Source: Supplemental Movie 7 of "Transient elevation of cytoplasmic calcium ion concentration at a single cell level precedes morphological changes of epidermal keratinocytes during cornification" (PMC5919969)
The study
The authors use two-photon microscopy in living, anaesthetised mice to follow cytoplasmic calcium in epidermal keratinocytes, and ask how it relates to cornification, the programmed cell death that turns granular cells into cornified cells.

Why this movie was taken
It follows calcium and cell morphology together in the uppermost granular layer of mice expressing GCaMP3 and tdTomato throughout the body. Green is GCaMP3 (brighter when calcium rises); red is tdTomato, a fluorescent protein that shows cell morphology, including nuclei and cytoplasmic granules, and lets the granular and cornified layers be told apart by brightness. The skin is probably fingertip, as in the matching figure, but the movie caption does not say. Single horizontal view. The opening frame is a drawn key, not data: white lines mark the granular/cornified layer borders and yellow outlines mark the granular cells of interest. A clock (h:m:s) is printed, reading 00:48:00 in the last frame; the frame interval is not stated. Scale bar 20 µm.

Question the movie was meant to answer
How do the calcium signal and the appearance of individual granular cells behave over time, and are they related?

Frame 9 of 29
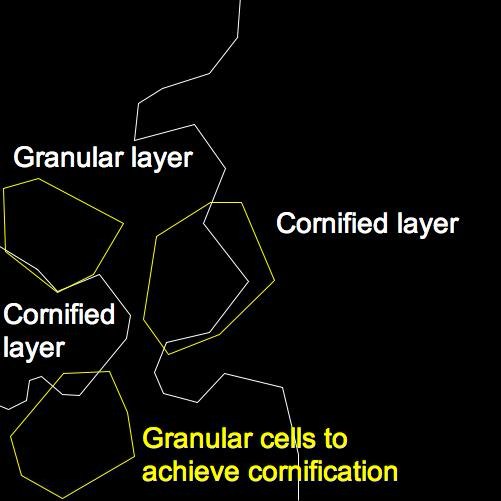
The uppermost granular layer is where living keratinocytes turn into the dead, cross-linked cells of the skin barrier. From other work, granular cells carry keratohyalin and lamellar granules and are joined by tight junctions. To cornify, they break down their nucleus and organelles, and calcium-dependent transglutaminases cross-link proteins beneath the membrane into a tough envelope. Calcium is therefore a plausible part of this death programme, but whether it rises before, during or after the visible changes in a cell is what the experiment can test: GCaMP3 reports cytoplasmic calcium, while tdTomato shows the nucleus, granules and layer identity of the same cell.

No cell's state can be read yet, because this frame is a drawn map without fluorescence. It places a tongue of granular layer between two cornified regions, so one horizontal plane cuts both living and dead cells, probably because the layers undulate. Three granular cells are outlined, all touching or crossing the drawn border, where flattened cells probably overlap or the border was drawn for a different moment. The authors label them as cells that will achieve cornification, a judgement made from the whole recording. The unmarked granular neighbours offer a comparison: does calcium change specifically in the cells that transform?

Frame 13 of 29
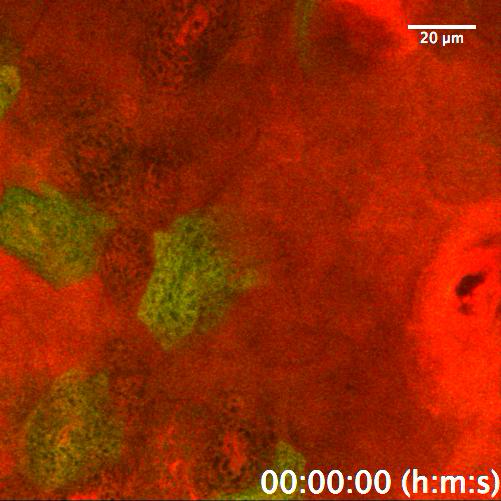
Individual granular cells, rather than the whole layer, hold high cytoplasmic calcium as recording begins. All three marked cells already have strong GCaMP3 signal, while most granular neighbours are dim, including the small cell wedged between two of them. This argues against a layer-wide calcium rise, although one frame cannot separate calcium from unequal reporter levels, and any rise began before time zero. A few unmarked cells at the field edges are also bright, so their fate is a useful test.

The marked cells have not lost their granular structure. The central one is densely packed with dark, signal-excluding granules, probably keratohyalin, and the lower one still has a tdTomato-bright central patch, probably its nucleus, like that of several dim neighbours. High calcium therefore coexists with at least some intact organelles, and probably precedes their loss. The upper cell is smoother and may be further along. The cornified regions show neither clear nuclei nor granules and little GCaMP3 signal, consistent with cells past this stage.

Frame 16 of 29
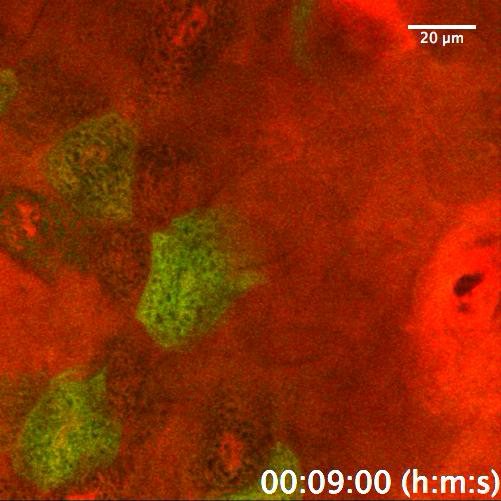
A granular cell just above the upper marked cell has raised its own cytoplasmic calcium within minutes: its GCaMP3 is dim at time zero, faint by 6 min, and fills the whole cell by 9 min. The change makes unequal reporter levels a poor explanation. Adjoining granular cells stay dim, so there is no obvious spread between neighbours, although a distant cell at the field edge beside the lower marked cell starts to brighten at the same time. The cell above still has granules and a probable nucleus, so its calcium rise precedes any visible loss of either.

The lower marked cell brightens further and the central one strengthens modestly, with granules still visible. The upper marked cell instead loses about nine tenths of its excess GCaMP3 signal by 6 min, and only then does a ragged tdTomato-bright patch, probably its nucleus, become prominent at 9 min amid coarse mottling. Calcium, or the reporter's response to it, has therefore fallen in a cell that still has a nucleus. Alternatively, the cell has thinned or the plane has shifted, exposing a low-calcium granular cell beneath.

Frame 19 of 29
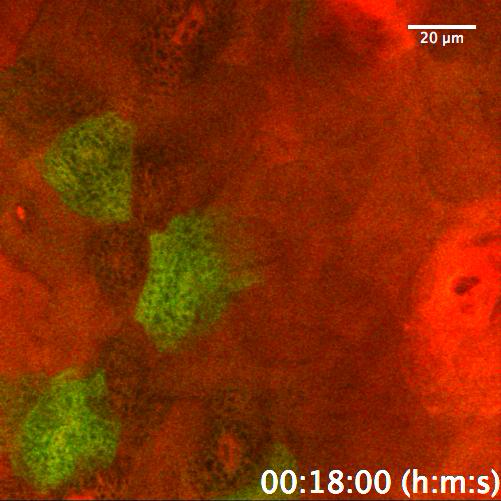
The upper marked cell is now cornifying: with almost no GCaMP3 signal left, its probable nucleus collapses. The ragged tdTomato-bright patch becomes one compact spot between 9 and 12 min, then shrinks to about a fifth of that area by 18 min. The mottled cytoplasm around it turns smooth, and its tdTomato rises from about three quarters of the brightness of the broad cornified region at 3 min to match it by 15 to 18 min. This ordered change makes an exposed underlying granular cell unlikely: GCaMP3 fell first, before the nucleus condensed. Condensation and breakdown would explain the shrinking spot, though part of it may leave the plane. The GCaMP3 loss need not be a calcium fall. In other work on mouse granular cells, the cytoplasm acidifies after prolonged high calcium while calcium stays high (PMC10744242), and protonation dims the GCaMP fluorophore (PMC4630588).

The recently activated cell above keeps brightening, as does the edge cell beside the lower marked one, while the central and lower marked cells remain high and granular. High calcium can thus last many minutes before the rapid structural collapse. Dim neighbours keep their granules, including the one wedged between active cells.

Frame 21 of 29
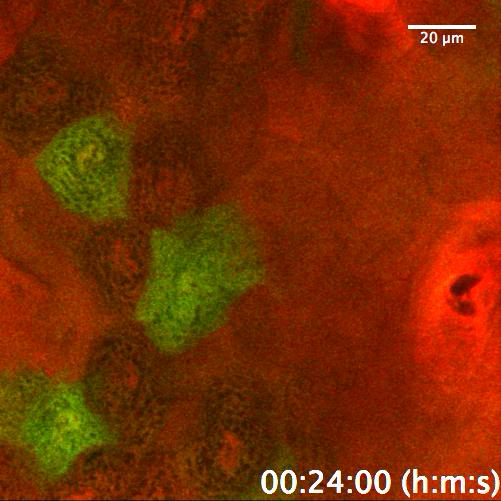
The central marked cell now begins to lose its granules while its calcium signal is still high. Its coarse, dark granules blur into a finer texture between 21 and 24 min, as GCaMP3 dims only slightly. Defocus is unlikely to be the whole cause, because granules and probable nuclei stay clear in several neighbours. Granule dispersal, perhaps releasing keratohyalin proteins into the cytoplasm, may therefore start before most of the GCaMP3 signal is lost. In other work acidification triggers loss of these granules (PMC10744242), so this could be an early sign of it.

In the cell that cornified first, the last tdTomato-bright nuclear spot fades away by 24 min, leaving smooth cytoplasm. Breakdown is likely, but the plane has probably moved slightly deeper, since several dim cells reveal nuclei together. The same shift probably explains why the lower marked cell covers less area while staying bright and granular.

The recently activated cell still has high calcium and now shows a clear nucleus amid granules, and the edge cell beside the lower marked one also keeps brightening. At the top and bottom field edges, by contrast, two unmarked cells that were GCaMP3-bright from the start are fading. Dim neighbours remain granular.

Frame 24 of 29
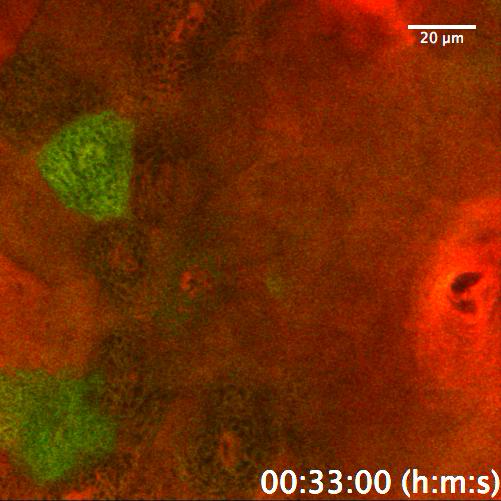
The central marked cell crosses from granular to cornified appearance: after at least 27 min of high calcium, about half of its GCaMP3 signal goes between 27 and 30 min and only a trace remains at 33 min. At 30 min it is smooth, and its tdTomato has dipped; by 33 min tdTomato has jumped across the whole cell toward the level of the cornified layer. A brighter ragged patch, probably the condensing nucleus, stands out in it. In human epidermal equivalents, cornifying cells thicken while a cytoplasmic dye dims, then flatten as it brightens and the nucleus shrinks (PMC7099034). Similar thickening and flattening may explain the dip and jump. The cell has not simply leaked its contents, but calcium fall and acidification remain inseparable.

The two unmarked edge cells at the top and bottom, whose GCaMP3 had been fading, make the same abrupt tdTomato jump between 27 and 30 min. Cells that started with high calcium are thus following the marked ones, and no dim neighbour does so.

The lower marked cell appears next in line: its granules and central patch blur as it loses nearly half of its excess GCaMP3 between 27 and 33 min. The later-activated cell stays bright, granular and nucleated. Each cell seems to run its own clock.

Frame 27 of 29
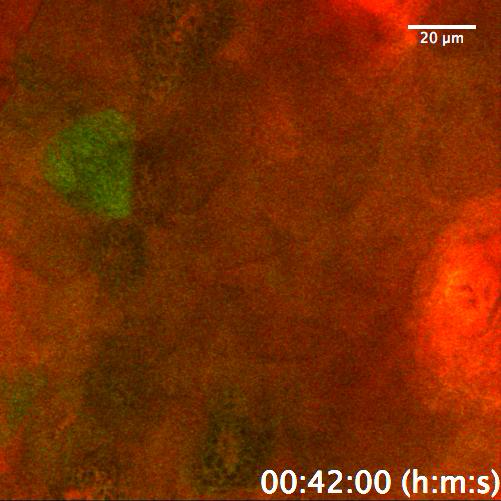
The lower marked cell completes the sequence. GCaMP3, already falling, drops to near background by 36 min; then tdTomato jumps across the whole cell toward cornified brightness between 36 and 39 min. A compact streak, probably the condensed nucleus, appears with this jump and has nearly faded into smooth cytoplasm by 42 min. In the central cell, the ragged nucleus narrows to a small spot at 36 min and is gone by 39 min. All three marked cells therefore share the late order: GCaMP3 falls, tdTomato rises to cornified level, and the nucleus condenses and disappears within minutes. The early step is less uniform, because granule blurring in the lower cell overlapped its GCaMP3 fall instead of clearly preceding it.

The later-activated cell may be entering the same phase, as it dims from 36 min and its granules and nucleus blur after about 30 min of high calcium. Its tdTomato has not jumped. Dim granular neighbours also soften, probably because the plane has moved shallower, so its state is uncertain. Beside the lower cell, the edge cell that brightened from 9 min now also loses most of its GCaMP3 signal, giving a second complete rise and fall, but too little of it is visible to judge its fate.

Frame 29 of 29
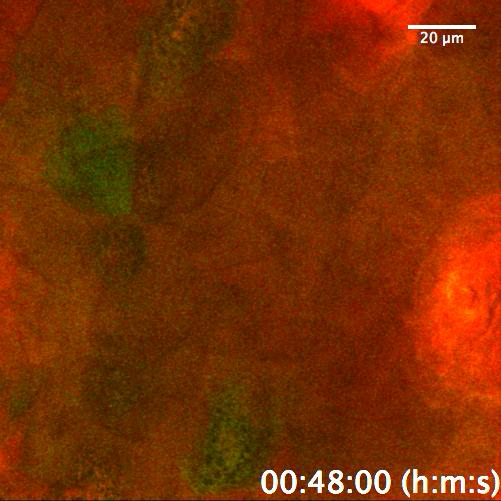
Calcium appears to be rising in a new granular cell just as the later-activated cell winds down. Between 45 and 48 min, GCaMP3 brightens clearly through a formerly dim cell that lies beside the lower marked cell's position, beyond a granular cell that stays dim. Its granules stand out as dark holes in the brighter cytoplasm, so calcium again rises while granules are intact. A granular cell above the later-activated one brightens over the same interval, to a lower level. The wedged cell stays dim, which argues against a layer-wide rise, but a focus shift could contribute and one time point cannot show that either rise lasts.

The later-activated cell loses GCaMP3 steadily from 42 to 48 min, keeping about a third of its peak excess, without clear granules or a nucleus. Granules remain sharp in other cells, so its earlier blurring was probably real. Its tdTomato keeps falling and has not made the jump to cornified brightness, and no condensed nucleus appears. The recording ends there, leaving its cornification likely but unproven. Together, the cells link a prolonged, cell-by-cell calcium rise to the later collapse, but watching alone cannot show that calcium causes it.

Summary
Granular keratinocytes raise cytoplasmic calcium one by one, hold it high for tens of minutes while still granular and nucleated, then transform within minutes. At time zero the three marked cells were already GCaMP3-bright. The upper one had lost about nine tenths of its signal by 6 min, its probable nucleus condensed at 9–12 min, and the remnant was gone by 24 min. The central cell's granules began to blur at 21–24 min, half of its GCaMP3 went at 27–30 min, and its nucleus disappeared by 39 min. The lower cell blurred and lost GCaMP3 together from 27 to 36 min, and had nearly lost its condensed nucleus by 42 min. In each, whole-cell tdTomato then rose to near the cornified level: at 6–15, 30–36 and 36–42 min. Two unmarked, initially bright cells at the field edges also faded and made this jump, both at 27–30 min.

Two unmarked cells switched on at about 6–9 min and were fading by the end. A formerly dim cell beside the lower marked cell, and one above the later-activated cell, brightened at 48 min.

From other work, calcium-dependent transglutaminases build the cornified envelope, so prolonged calcium probably aids the transformation. Envelope formation itself was not visible.

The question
Largely answered as a correlation. The three marked cells and two edge cells that took on cornified brightness all had high GCaMP3 beforehand, and no persistently dim neighbour made the abrupt jump (frames 13–29). The unmarked cell's calcium rise preceded structural loss (frames 16–24). GCaMP3 fell before nuclear condensation in all three marked cells. Granules blurred before the main GCaMP3 fall only in the central cell; in the lower cell the two overlapped, and the upper cell was already smooth when recording began.

Only two cells show both rise and decline, and neither is seen to finish. The GCaMP3 fall may not be a calcium fall: in other work on mouse granular cells, calcium stays high while the cytoplasm acidifies after about an hour (PMC10744242), which would dim the reporter. Focus shifts and the lack of perturbation leave causation unresolved.

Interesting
1. The wedged granular cell stays dim while adjoining cells are active. Each cell may control its own calcium entry or release, with little spread through gap junctions. I am fairly confident there is no obvious spread, but unsure why. Faster imaging, photoactivated calcium release in one cell and gap-junction blockade would test this.

2. Some new rises begin near cells that are finishing: the unmarked cell brightens as the adjacent upper cell fades, and the last cell to brighten neighbours an edge cell that had transformed. Dying cells might cue selected replacements, but with so few events coincidence is likely. Mapping many events against randomized timing, then ablating single cells, would test it.

3. Whole-cell tdTomato dips as GCaMP3 is lost, then jumps within a frame or two as the nucleus condenses. In human epidermal equivalents, cornifying cells first thicken while a cytoplasmic dye dims, then flatten as it brightens (PMC7099034), so the same shape change may occur here. Acidification could accompany it, quenching GCaMP3, dissolving granules and activating nucleases. This is plausible but unproven from one plane. Imaging a pH-resistant calcium sensor with a pH sensor and a nuclear DNA or histone label, in z-stacks, would separate calcium fall, acidification, flattening and movement out of plane.

